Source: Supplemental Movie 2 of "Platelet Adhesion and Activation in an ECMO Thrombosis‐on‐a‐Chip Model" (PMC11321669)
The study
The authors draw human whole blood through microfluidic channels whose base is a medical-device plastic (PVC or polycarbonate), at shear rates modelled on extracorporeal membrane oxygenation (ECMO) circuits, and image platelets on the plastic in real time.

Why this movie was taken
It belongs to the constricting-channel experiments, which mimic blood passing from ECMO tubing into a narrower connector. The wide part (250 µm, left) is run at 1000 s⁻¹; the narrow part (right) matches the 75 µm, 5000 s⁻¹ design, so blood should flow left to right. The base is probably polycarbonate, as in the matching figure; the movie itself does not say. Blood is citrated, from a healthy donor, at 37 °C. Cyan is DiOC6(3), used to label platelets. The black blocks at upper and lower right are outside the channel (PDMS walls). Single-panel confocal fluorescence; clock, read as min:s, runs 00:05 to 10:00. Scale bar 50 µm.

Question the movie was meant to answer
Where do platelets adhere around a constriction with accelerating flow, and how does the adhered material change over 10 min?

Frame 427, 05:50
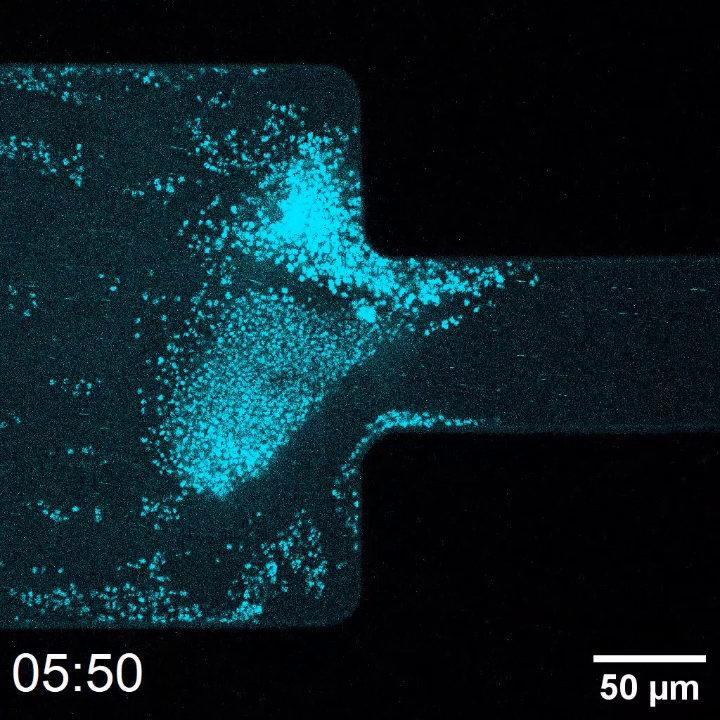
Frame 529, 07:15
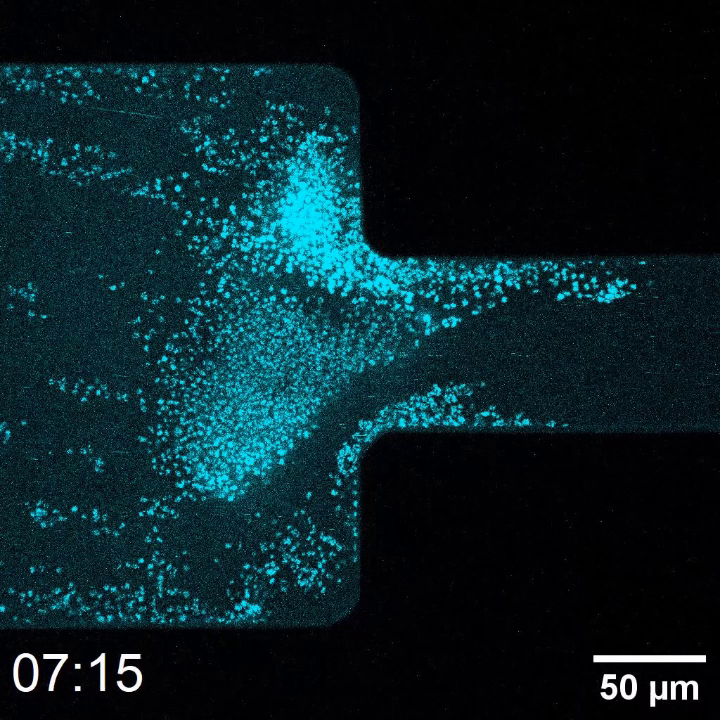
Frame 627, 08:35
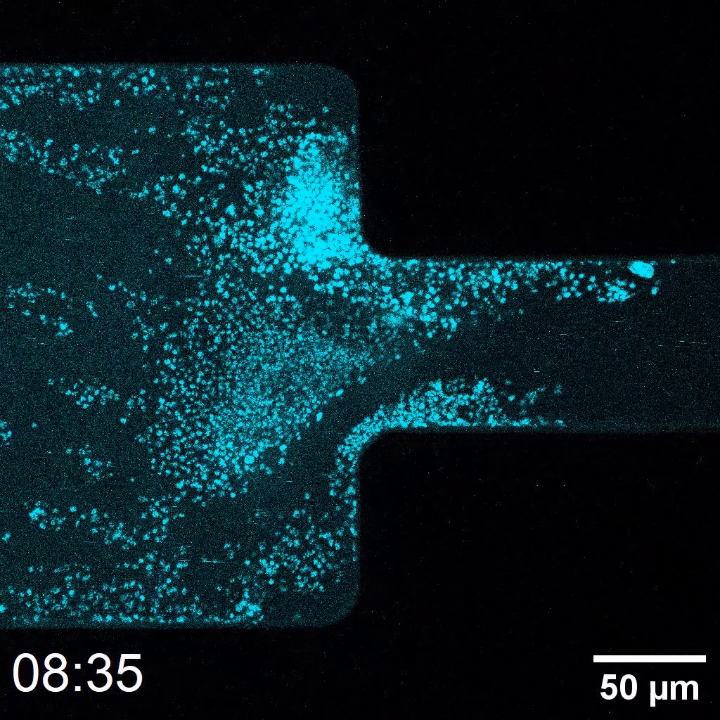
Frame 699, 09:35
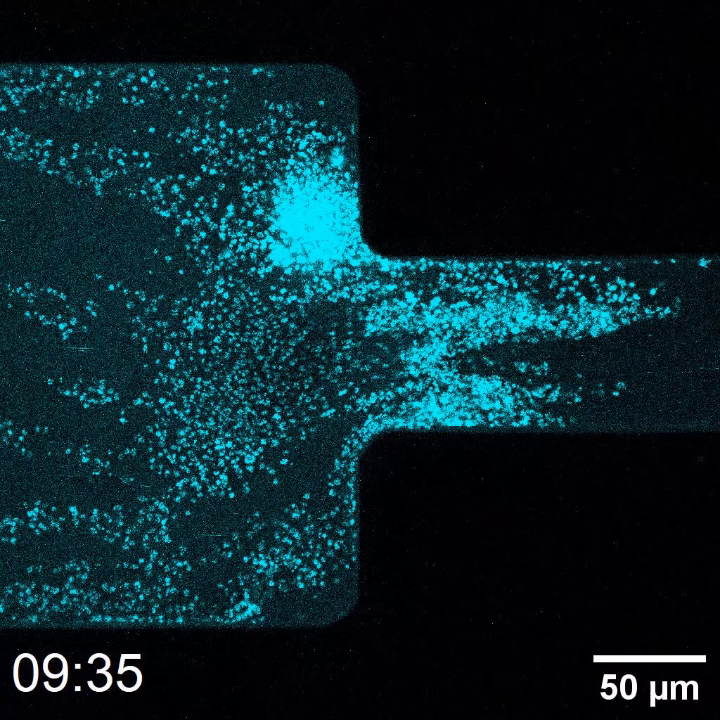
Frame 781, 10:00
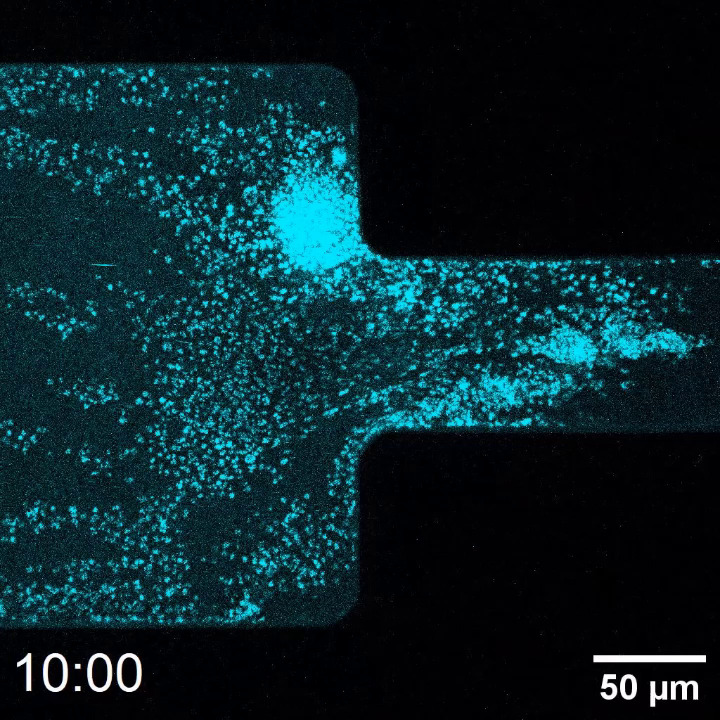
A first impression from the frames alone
A coordinated switch at about 08:35-08:50: several parts of the deposit change together after minutes of near-balance. Seen: between 08:35 and 08:50 the lower mass loses its haze, the upper mass becomes rounder and more saturated with a bright body on it, the bright body at the tail tip disappears, and a string of clumps appears along the inner edge of the upper tail. The lane, clear for about four minutes, is invaded from then on. The notes explain these pieces one by one; their coincidence suggests one trigger. Inference: candidates are a new embolus striking the upper mass, a flow or pressure pulse, or a height threshold at which drag peels the upper layer of the lower mass. Abruptness argues against slow platelet contraction as the whole cause of the denser upper mass.

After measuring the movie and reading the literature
Clot's upper layer leaves within fifteen seconds
In one channel, a platelet clot that had been thinning for minutes lost most of its remaining haze within about ten seconds and left a layer of platelets on the plastic, while the neighbouring clot became denser at about the same time or one image later.

Two platelet aggregates landed at the constriction mouth at about 04:30, one against the upper PDMS corner and one on the floor. The first reader saw several parts change together at 08:35-08:50 and suggested one trigger. This is one event in one channel, and the trigger cannot be tested: there is no z-stack, pressure log or upstream view.

The change is real. New images come every 5 s. At 515-530 s, 35.8% of lower-mass pixels dim and 31.3% of upper-mass pixels brighten, against at most 18.2% and 17.8% in the 19 other windows. Focus does not explain it: upstream cells stay sharp and equally bright, whereas the same measures register whole-field steps at 340 and 430 s.

The description needs correcting. The lower mass was not in balance; it had thinned since about 345 s. The tail-tip body is a one-image visitor of a kind present in 35 of 48 earlier images. The order is shallow: interpolated half-times put 14 of 16 upper tiles after the lower median, but in raw images both masses take their largest step between 520 and 525 s. The string (530 s) and lane crossing (540 s onward) do come later, and neither region shows such excursions at 275-510 s.

For the lower mass, haze vanished and left resolved cells. Of 303 spots, 54% persist over 515-535 s, against 73-78% in quiet windows, 77% upstream and 11% by chance. So part of the basal layer held; the rest cannot be divided between haze and lost cells. I infer that the thinned overlying part gave way to drag.

Whether the upper mass gained that material is open. The timing is suggestive (same step of 61), but the event was chosen after it was seen. Before it, lower-mass loss does not predict upper-mass gain at any lag tested. A body also lands on the upper mass at 520-530 s. Trackable cells around it do not move inward, which argues against contraction in this plane; its saturated core is untested. A pump pulse is not excluded.

The paper already reports the main part: multilayer aggregates detached and left a dense monolayer, citing this movie and Figure 3Div. Figure S4 and Figure 4 do not show the event. Slow drug-induced shedding to a single layer is known. What is left as new is the timing, the slow thinning, and an unproven link to the neighbour. The other 3 movies cannot test it. Fast z-stacks with a pressure log would.

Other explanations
1. New embolus striking the upper mass as sole trigger: about 15%. For: a body appears at its corner at 520 s and settles by 530 s. Against: it is small (about 20 um or less) and on the far side, and the lower mass is already falling at 515-520 s. It may explain part of the upper gain.
2. Flow or pressure pulse: about 8%. For: both masses take their largest step in the same 5 s; a mixed-sign brightness step at 505 s, throat -11%. Against: walls move less than about 1 px, with unknown sensitivity; upstream cells stay. Streaks are too few to measure flow (0-5 per 25 s upstream), so not excluded.
3. Focus change: about 3%. Against: upstream sharpness flat; true whole-field steps look different.
4. Platelet contraction as the whole cause of the denser upper mass: under 10%. Against: trackable surrounding cells move 0-2 px without inward pattern. The saturated core and anything above the plane are untested.
5. Upper and lower changes independent, close by chance: about 25% (raised from 15%). For: no earlier coupling; post hoc choice; one event. Against: each is the largest of its kind, in the same step of 61.
The probabilities overlap, since 1 and 5 can accompany detachment.

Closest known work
Nearest: PMC11321669 (source, opened): same movie, same detachment, same monolayer left. Left as new: only the 5-s timing, the slow thinning before it, and the near-simultaneous upper-mass change.
PMC8745592 (opened): preformed thrombi on collagen or plaque at 1000 /s shed to a single layer over minutes under Syk inhibition. Same end state; differs in being drug-induced, slow and on other surfaces.
PMC6627598 (opened, matched passages): cycles of unstable adhesion and embolism in stenosed collagen channels; same class, no neighbour effect in the passages read.
PMC2853564 (opened, matched passages): P2Y12 blockade raises embolization; different trigger.
PMC3880267 (opened, matched passages): thrombus detachment scored by resumed flow in a stenosis; bulk readout.
PMC12581891 (opened): no match for embol-, detach-, rupture, dislodg-.
PMC7596481 (abstract opening only): clot growth and shrinkage at high shear.

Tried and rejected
- Coupling between masses before the switch: negative at all seven lags.
- Strict order of the two masses: holds in interpolated times (14 of 16 tiles), but the raw largest step is shared; claim narrowed.
- First intensity boxes were misplaced ('botTail' lay on PDMS); redrawn in a check. A check ended in an error after printing; a check failed before printing and was rerun as a check.
- Flow from streaks: too few. Wall position as pressure gauge: no shift, sensitivity unknown.
- Contraction by block matching: saturated core untrackable.
- Material balance: abandoned because of saturation.
- Tail-tip body as part of the switch: rejected, such bodies are frequent.
- Eight literature searches found no closer case than the source.

